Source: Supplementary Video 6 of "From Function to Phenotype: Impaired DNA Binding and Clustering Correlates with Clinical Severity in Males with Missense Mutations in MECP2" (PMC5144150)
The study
The authors express GFP-tagged human MeCP2, wild type or carrying single amino-acid substitutions, in mouse C2C12 myoblasts. They compare how the proteins bind and organise heterochromatin, and relate this to clinical features of male patients.

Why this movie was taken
It is the wild-type reference in a set of live-cell FRAP (fluorescence recovery after photobleaching) movies; the others show mutants. Green is MeCP2_E1-GFP, transiently expressed; chromocenters are heterochromatin clusters to which MeCP2 binds. Single panel, one GFP channel, confocal, 63x oil objective, 37 °C and 5% CO2. The stated protocol is 25 pre-bleach frames, a 200 µs bleach of a chromocenter with a 405 nm laser, then at least 200 post-bleach frames at equal intervals. A figure legend gives 108.784 ms per frame, but no clock is printed and it is unsure that this applies to this file. No scale bar.

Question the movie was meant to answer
How does wild-type MeCP2-GFP fluorescence at a chromocenter behave over time after photobleaching, as a measure of the protein's mobility and binding?

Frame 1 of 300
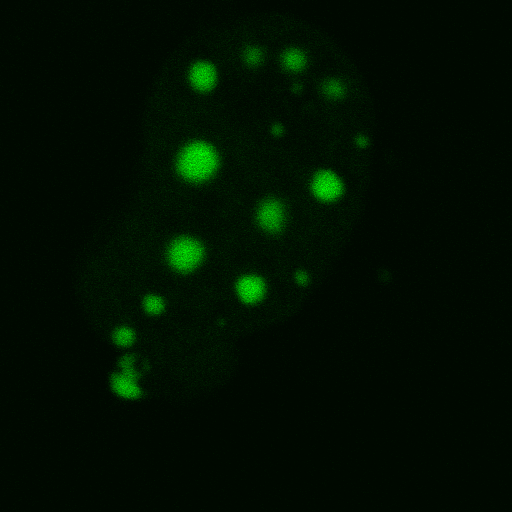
The nucleus of a living mouse myoblast holds wild-type MeCP2-GFP concentrated in its chromocenters, where the pericentromeric heterochromatin of several chromosomes clusters. Mouse chromocenters are built on major satellite repeats rich in methylated CpG, and MeCP2 is known to dock there through its methyl-CpG-binding domain, helped by other DNA-contacting regions. In other work in myoblasts, raising MeCP2 levels makes chromocenters merge into fewer, larger ones. The big, smooth, round bodies here fit that, but one time point cannot show fusion.

The system is probably in binding steady state, before any bleach: about fifteen foci carry the protein, no large one looks selectively emptied, and only a faint nucleoplasmic pool reveals the lobed nuclear outline. That contrast says most MeCP2 is chromatin-bound at any instant, though not how long each molecule stays. The dimmer foci may hold less heterochromatin or lie partly out of focus. At one end of the nucleus, several foci touch in an irregular cluster.

FRAP will ask about residence. The laser will destroy GFP fluorescence in one chromocenter, presumably leaving the proteins bound; signal can return only as bleached molecules unbind and fluorescent ones arrive from the nucleoplasm, or redistribute from unbleached parts of the same chromocenter. Tighter binding means slower recovery.

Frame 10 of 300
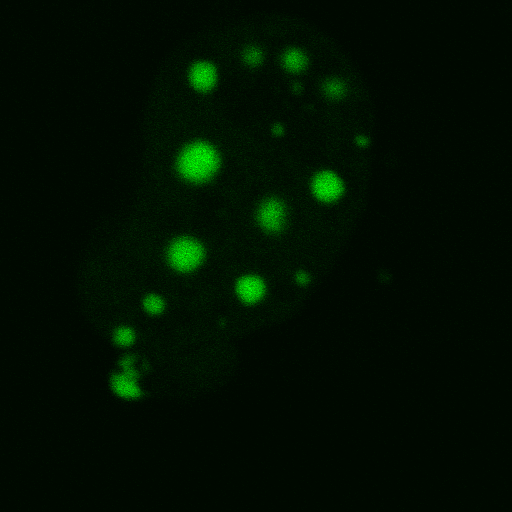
The nucleus holds its arrangement: every chromocenter keeps its size and place, and the faint nucleoplasmic pool stays level. No chromocenter has been bleached yet, which fits the stated 25-frame baseline.

The GFP signal is not quite in steady state, though. Most large chromocenters gain a few per cent, too little to notice from one frame to the next. MeCP2 is unlikely to be accumulating that fast in about one second (if the legend's rate applies), so the scanning light is probably switching some dim GFP on, or the focus is creeping. Either way imaging is not yet costing signal, and a slow rise in an unbleached chromocenter need not mean that MeCP2 has arrived there.

A near-constant level does not mean the molecules are still. MeCP2 could be leaving and rejoining the heterochromatin continually at equal rates, or staying bound throughout; with every copy equally fluorescent, the two look the same. The bleach is needed to tell them apart.

The touching foci at the nuclear end neither merge nor separate, but this interval is probably too short to reveal chromocenter fusion.

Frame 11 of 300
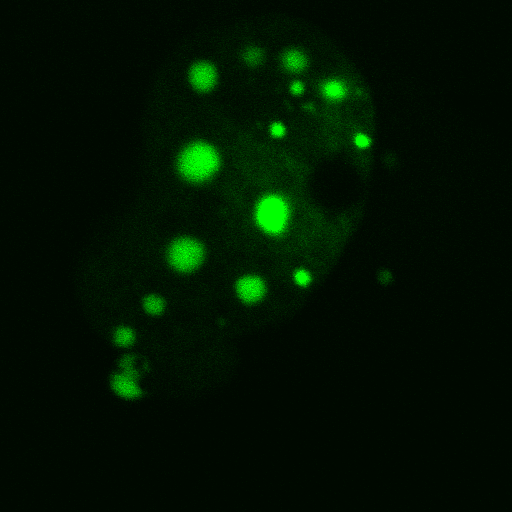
The bleach has struck: the chromocenter near one side of the nucleus has lost almost all its MeCP2-GFP signal, and the faint nucleoplasm around it is dark too. The heterochromatin and its MeCP2 are presumably still there, with their GFP destroyed, and there is no visible return yet. The bleach comes after ten frames, not the stated 25.

Unexpectedly, chromocenters around the target brighten about three- to fourfold, as does the nucleoplasm between them, while the effect falls off with distance: large bodies across the nucleus gain about 10–30%, and those in the far lobe only about 5%. Bleached protein cannot brighten its neighbours by binding them. Probably weaker 405 nm light around the target switched GFP from a dim or dark state to a bright one. A focus shift fits less well, since the gain is graded around the target and dim foci far away barely share in it. The nearest large body and several small ones now saturate the detector, so the broader look of that large body need not be growth, and its later losses may be hidden. Brightness near the target therefore no longer reports MeCP2 amount alone, and recovery could be fed by this brightened pool.

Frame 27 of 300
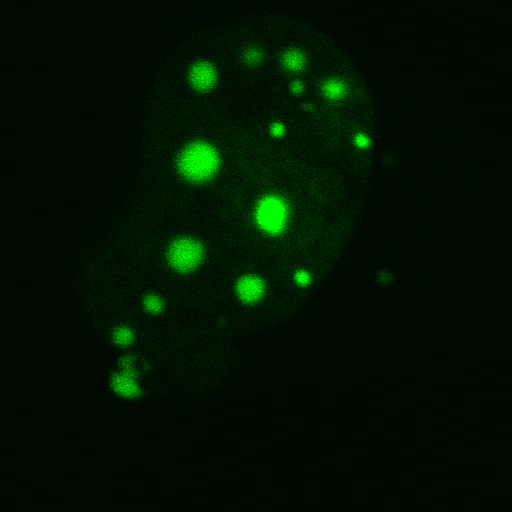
Fluorescent MeCP2-GFP is flowing back into the bleached region in two phases. The unbound pool returns first: the darkened zone fills within the first few frames, as expected if free protein diffuses quickly. The brightened nucleoplasm nearby fades too, but it is still clearly brighter than nucleoplasm farther off, so this pool has not yet evened out. The chromocenter itself recovers far more slowly, to only about a seventh of its former brightness, so bound MeCP2 must be leaving gradually to free sites for fluorescent copies.

By now a faint ring stands at about the chromocenter's former edge, brighter than an interior that is also beginning to fill. Arriving molecules are probably captured at the surface and rebind repeatedly before getting deeper. This rim-first pattern argues that exchange with the nucleoplasm feeds recovery, since no bright remnant is left inside to redistribute.

Small brightened foci near the target dim by about 12–17% while keeping their size; the large one is saturated, so its loss cannot be judged. They may be trading brightened copies for ordinary ones, faster in small bodies, though relaxation of the switched GFP could contribute. Large distant chromocenters creep up a few per cent, no faster than before the bleach, so that gain need not be captured protein.

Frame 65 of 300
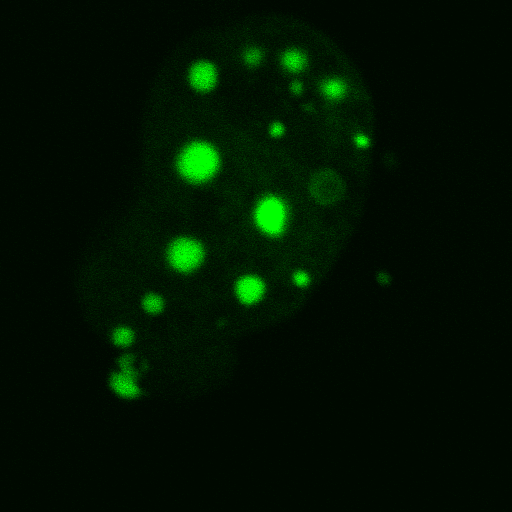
Wild-type MeCP2 keeps exchanging into the bleached chromocenter, and fluorescent copies are now working inward from its surface. The rim brightens steadily and the interior fills to roughly four fifths of the rim's level, though the whole body is still under a third of its former brightness. Intact large chromocenters show no such rim, so the ring probably reflects the route of entry rather than denser binding sites at the edge. Repeated capture and release would slow inward travel, although restricted movement within compact heterochromatin could also contribute.

The body is still round and in place, but its outer border now lies beyond the pre-bleach edge, by roughly a third in width, while unsaturated intact chromocenters keep their size. Part of this could come from signal sitting in the shell; otherwise the bleached heterochromatin has probably loosened, so the bleach may not have left it intact.

The nearby nucleoplasm declines a little further toward the level elsewhere. Small brightened foci dim by another 12–17%, while distant large chromocenters gain about 10–15%. That pairing would suit release of switched copies and their capture elsewhere, but the distant bodies were already rising before the bleach, so slow switching of GFP by the scanning light fits as well.

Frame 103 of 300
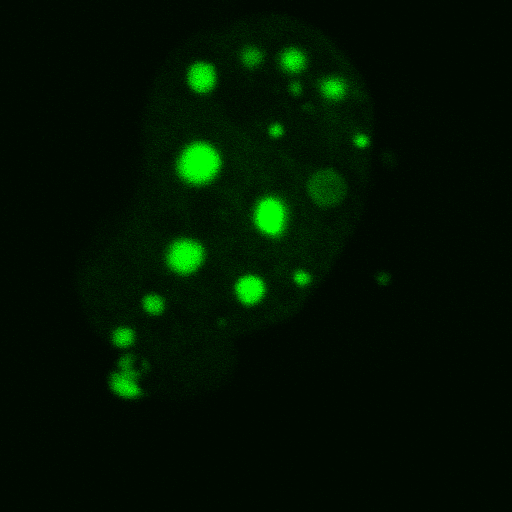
Fluorescent MeCP2-GFP has now reached the middle of the bleached chromocenter: the rim blends away step by step into a nearly even disc, which keeps brightening, to about 40% of its former level, but stays far below its intact neighbours. MeCP2 therefore penetrates the whole heterochromatin body, so its core is not sealed off, although blur from the shell above and below could add some central signal. With the rim almost gone the disc is still clearly wider than the original body, which makes real loosening of its heterochromatin more likely than a shell effect. The same incoming protein is thus spread over a larger area.

Evening out while still dim suggests that protein spreads inside faster than fresh copies replace bleached ones overall. Free protein diffuses fast, but the pool is faint, so few fluorescent molecules may be available to enter per unit time. Slow release of bleached copies would also hold recovery back.

Small foci near the target dim by a further 10–17%, and most distant unsaturated chromocenters brighten by about 5–15%. Exchange between bodies would do this, as would GFP drifting toward a common bright fraction under the scanning light. The large brightened neighbour is still saturated at its core, but its saturated area is shrinking, so it too is losing signal.

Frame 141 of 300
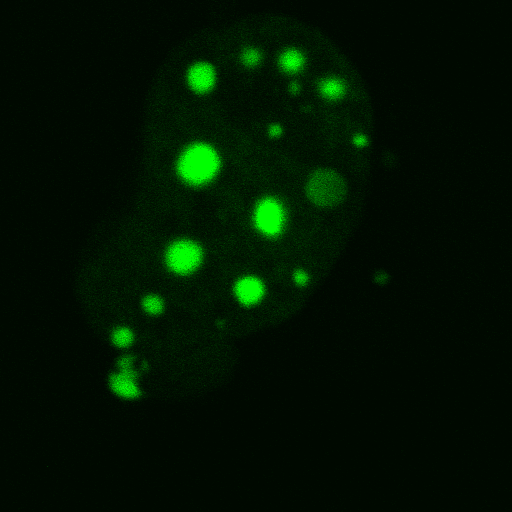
Bleached MeCP2 keeps being replaced in the target chromocenter, now as bulk turnover. The body brightens by about 15%, to nearly half its former level, as an almost even disc with no clear rim or lagging core, and stays far dimmer than intact chromocenters. Travel from the surface to the centre therefore no longer seems to be the main limit. Probably what remains is the gradual release of bleached copies, together with supply from the faint free pool, which has many binding sites to refill in so large a body. These two limits cannot be separated here, and a slow rise does not yet show a permanently immobile fraction.

The target is now about 40% wider than before the bleach, so its brightness understates the number of fluorescent copies that have entered.

Small foci near the target dim by another 10–15%, while unsaturated distant bodies still gain, up to about 13%. Ordinary fading from imaging cannot explain this, since the nucleus as a whole is not losing signal. Small bodies exchanging a larger share of their protein in the same time remain a good fit, with light-driven switching of GFP as the rival. The arrangement of chromocenters is stable, and apart from the widened target their sizes are too.

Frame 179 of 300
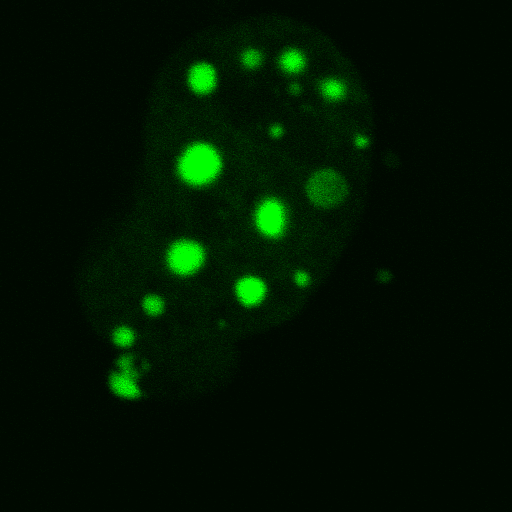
Exchange of MeCP2 in the bleached chromocenter continues: the even disc gains about another 10% and now stands at roughly half its former brightness, still far below intact large bodies. Even filling with incomplete return points away from travel inside the body as the main limit, and toward slow replacement of bleached copies as a whole.

Because the body has widened, its summed signal has come closer to the original, at roughly nine tenths. That does not mean nine tenths of the protein has been exchanged: incoming copies include some made brighter by the 405 nm light, and intact unsaturated bodies now also shine well above their own starting level. Compared with them the target still lags, as expected if a good part of its MeCP2 has not yet swapped. A long-lived bound fraction, or repeated rebinding within the same body, would both do this; a truly immobile fraction remains unproven.

Small foci near the target fade by about 6–8%, distant unsaturated ones gain about 5%, and the chromocenter layout is unchanged. Brightness across the intact bodies is converging, which free exchange would produce, so it cannot be said that they are keeping their MeCP2 to themselves.

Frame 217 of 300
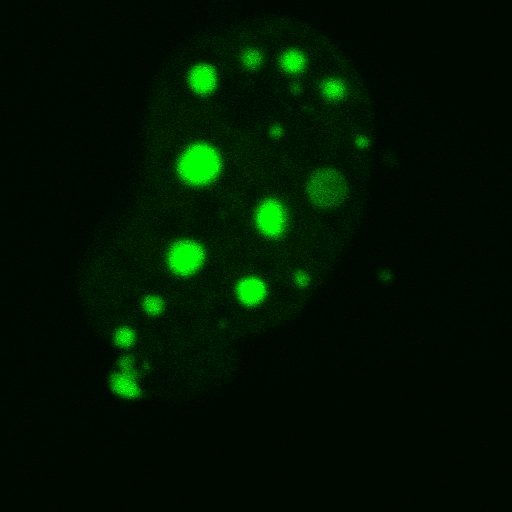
The bleached chromocenter is still gaining fluorescent MeCP2-GFP, but more slowly: the even disc brightens by about 6% over this interval, half the previous gain, and remains far dimmer than intact large bodies. Its summed signal rises slightly more, because the body also keeps widening. Replacement of bleached copies is therefore slowing without having stopped. If the legend's rate applies, only about 22 seconds have passed since the bleach, so the approach to a level could reflect the last, slowest exchange as easily as a fixed fraction.

Small foci near the target dim by another 7–9%, and unsaturated distant bodies gain about 4–6%, so the brightened and the ordinary chromocenters are still drawing together. Exchange between bodies and switching of GFP by the scanning light both remain possible.

The largest intact chromocenters are saturated, so their steady look says little about retention. The gap between them and the target nevertheless shows that fluorescence has not equalised across the nucleus. The heterochromatin layout stays unchanged.

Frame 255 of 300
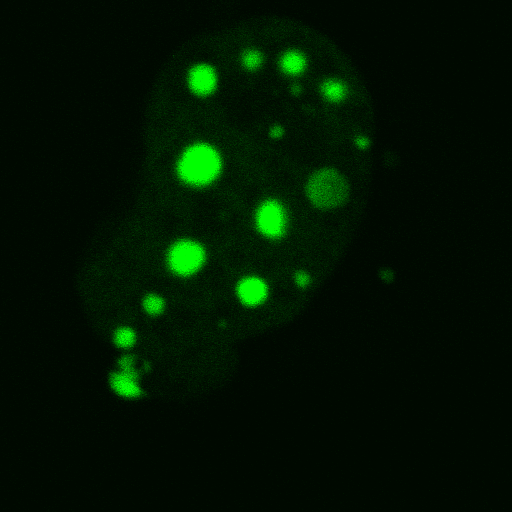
MeCP2 in the bleached chromocenter is still being replaced, though the gain is now too small to see between neighbouring frames. Over the interval the even disc brightens by about 3%, and its summed signal by about 6%, as the body continues to widen slightly. The core stands near three fifths of its former brightness, far dimmer than intact large chromocenters. Flat-looking brightness here partly reflects dilution in a swollen body, so it is not a true plateau. If the legend's rate applies, about 27 seconds have passed since the bleach; the steadily shrinking gain fits a slowly exchanging bound fraction, without showing that any of it is permanent.

The nucleoplasmic pool around the target holds level, and the small foci near it lose only about 3–6%, which suggests that the readily exchanging MeCP2 is close to balance. Saturation in the intact large bodies does not create the gap; it means their true signal, and so the shortfall in the bleached body, may be larger than it looks. No chromocenters fuse.

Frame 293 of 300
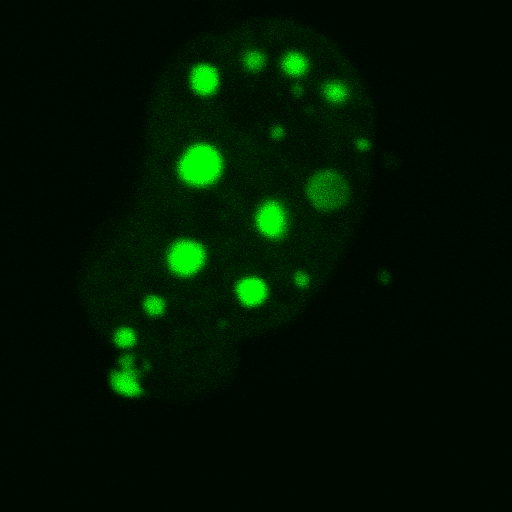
MeCP2 in the bleached chromocenter gains little more: the core rises by only about 2%, just above noise, while the summed signal of the slightly wider body rises by about 4%. Entry has slowed greatly but still registers. If the legend's rate applies, about 31 seconds have passed since the bleach. Wild-type MeCP2 thus shows gradual exchange that entered from the surface, spread through the body and then slowed, with some of the original copies probably still bound or rebinding within the same body. In cultured mouse neurons, single MeCP2 molecules stay bound for about 2 or 7 seconds [PMC6957317]; if myoblasts are similar, repeated rebinding would be needed for retention this long.

The size of the retained part stays uncertain, because the bleach removed GFP from the shared pool, light altered brightness around the target and perhaps elsewhere, several intact bodies look saturated, and the target is diluted by swelling.

The chromocenters do not fuse, and intact ones keep their size. Those in the larger lobe shift very slightly together, which suggests slow movement of the nucleus rather than rearrangement of its heterochromatin; a small dip in a few foci at that end may be a focus change.

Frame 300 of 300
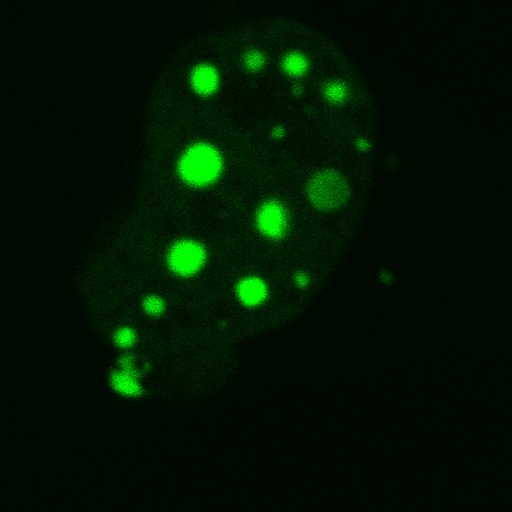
The system did not visibly change over these last seven frames, under a second if the legend's rate applies. The bleached chromocenter ends as an even, widened disc, and the intact chromocenters and the faint nucleoplasmic pool also hold.

The movie thus ends with wild-type MeCP2 only partly exchanged: fluorescent copies entered from the surface, spread through the heterochromatin and kept arriving at a falling rate. The core finishes at about 60% of its own pre-bleach brightness. Summed over the swollen body the signal slightly exceeds its starting value, yet intact bodies have themselves risen to about one and a half to two times theirs, so by that comparison the target remains well short. Probably many copies stay bound or keep rebinding nearby, which would suit a protein that holds chromocenters together, though this recording does not test that role.

As a reference for the mutants, the recovery needs correction for altered brightness, saturation, swelling and GFP lost from the shared pool, and a longer recording would be needed to separate slow exchange from permanent binding.

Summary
Wild-type MeCP2-GFP concentrates in the chromocenters of a lobed myoblast nucleus, above a faint nucleoplasmic pool. Through frame 10 the layout is steady, but most large bodies already brighten by a few per cent. Times below assume the legend's frame rate. The bleach at frame 11 darkens one chromocenter and the nucleoplasm around it, while nearby bodies brighten about three- to fourfold, less with distance, probably because stray 405 nm light switched dim GFP on. By frame 27 (1.7 s later) free protein has refilled the dark zone, though nucleoplasm near the target is still brighter than elsewhere, and a rim marks the target above a dimmer interior. Copies then work inward (frame 65, 6 s) and fill the body almost evenly (frames 103–141, 10–14 s). Its core keeps brightening, from 46% of its former level at frame 141 to 52% at 179, 58% at 255 and 60% at the end (31 s).

The target also widens, by about 40% at frame 141 and 50% at frame 300, while unsaturated intact bodies keep their size. Swelling dilutes its MeCP2: the summed signal is still rising late, when the core looks almost flat.

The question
The movie answers partly. Wild-type MeCP2 is mobile but exchanges slowly: fluorescence returns first at the rim (frame 27), fills the interior (frames 65–141), then rises ever more slowly without a clear plateau. This fits free protein that moves quickly, plus copies that stay bound or rebind repeatedly. No reliable mobile fraction or residence time follows. The summed target signal ends slightly above its start, but intact bodies end at one and a half to two times theirs, so the target remains well short of them. GFP lost from the shared pool, altered brightness, saturation and swelling all distort the curve, and the frame rate is uncertain.

In the companion movies, also bleached at frame 11, the target core at frame 27 is back to about half or more of its former brightness for P152R, T158M and R111G, against about a tenth for wild type, P152A and P152H. With one cell each this is only an indication, but it fits slow exchange as a property of intact binding.

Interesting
The bleached chromocenter swells. Its outer border passes the old edge early and keeps creeping outward to the end. In other cells, 405 nm light alone can damage DNA [PMC6690239], and damaged chromatin expands within seconds to minutes [PMC12913851]; the same may have happened here. I am confident of the widening and unsure of the cause; focus drift seems unlikely because unsaturated intact bodies hold their size. Test with a DNA label, damage markers, z-stacks and a 488 nm bleach.

Brightness converges across the nucleus. Small foci near the target lose more than half of their brightened signal while distant bodies gain throughout. Switched MeCP2 may be moving between bodies, faster from small ones. However, distant bodies rose at a similar rate before the bleach, so scanning light may be switching GFP everywhere toward a common level. Test with photoactivatable MeCP2 in one chromocenter, an unbleached cell and fixed cells.

Recovery enters from the rim. Repeated binding or dense heterochromatin may slow inward travel. The pattern is clear, the mechanism uncertain. Test with half-chromocenter bleaches, comparing wild type, a binding-deficient mutant and inert GFP.

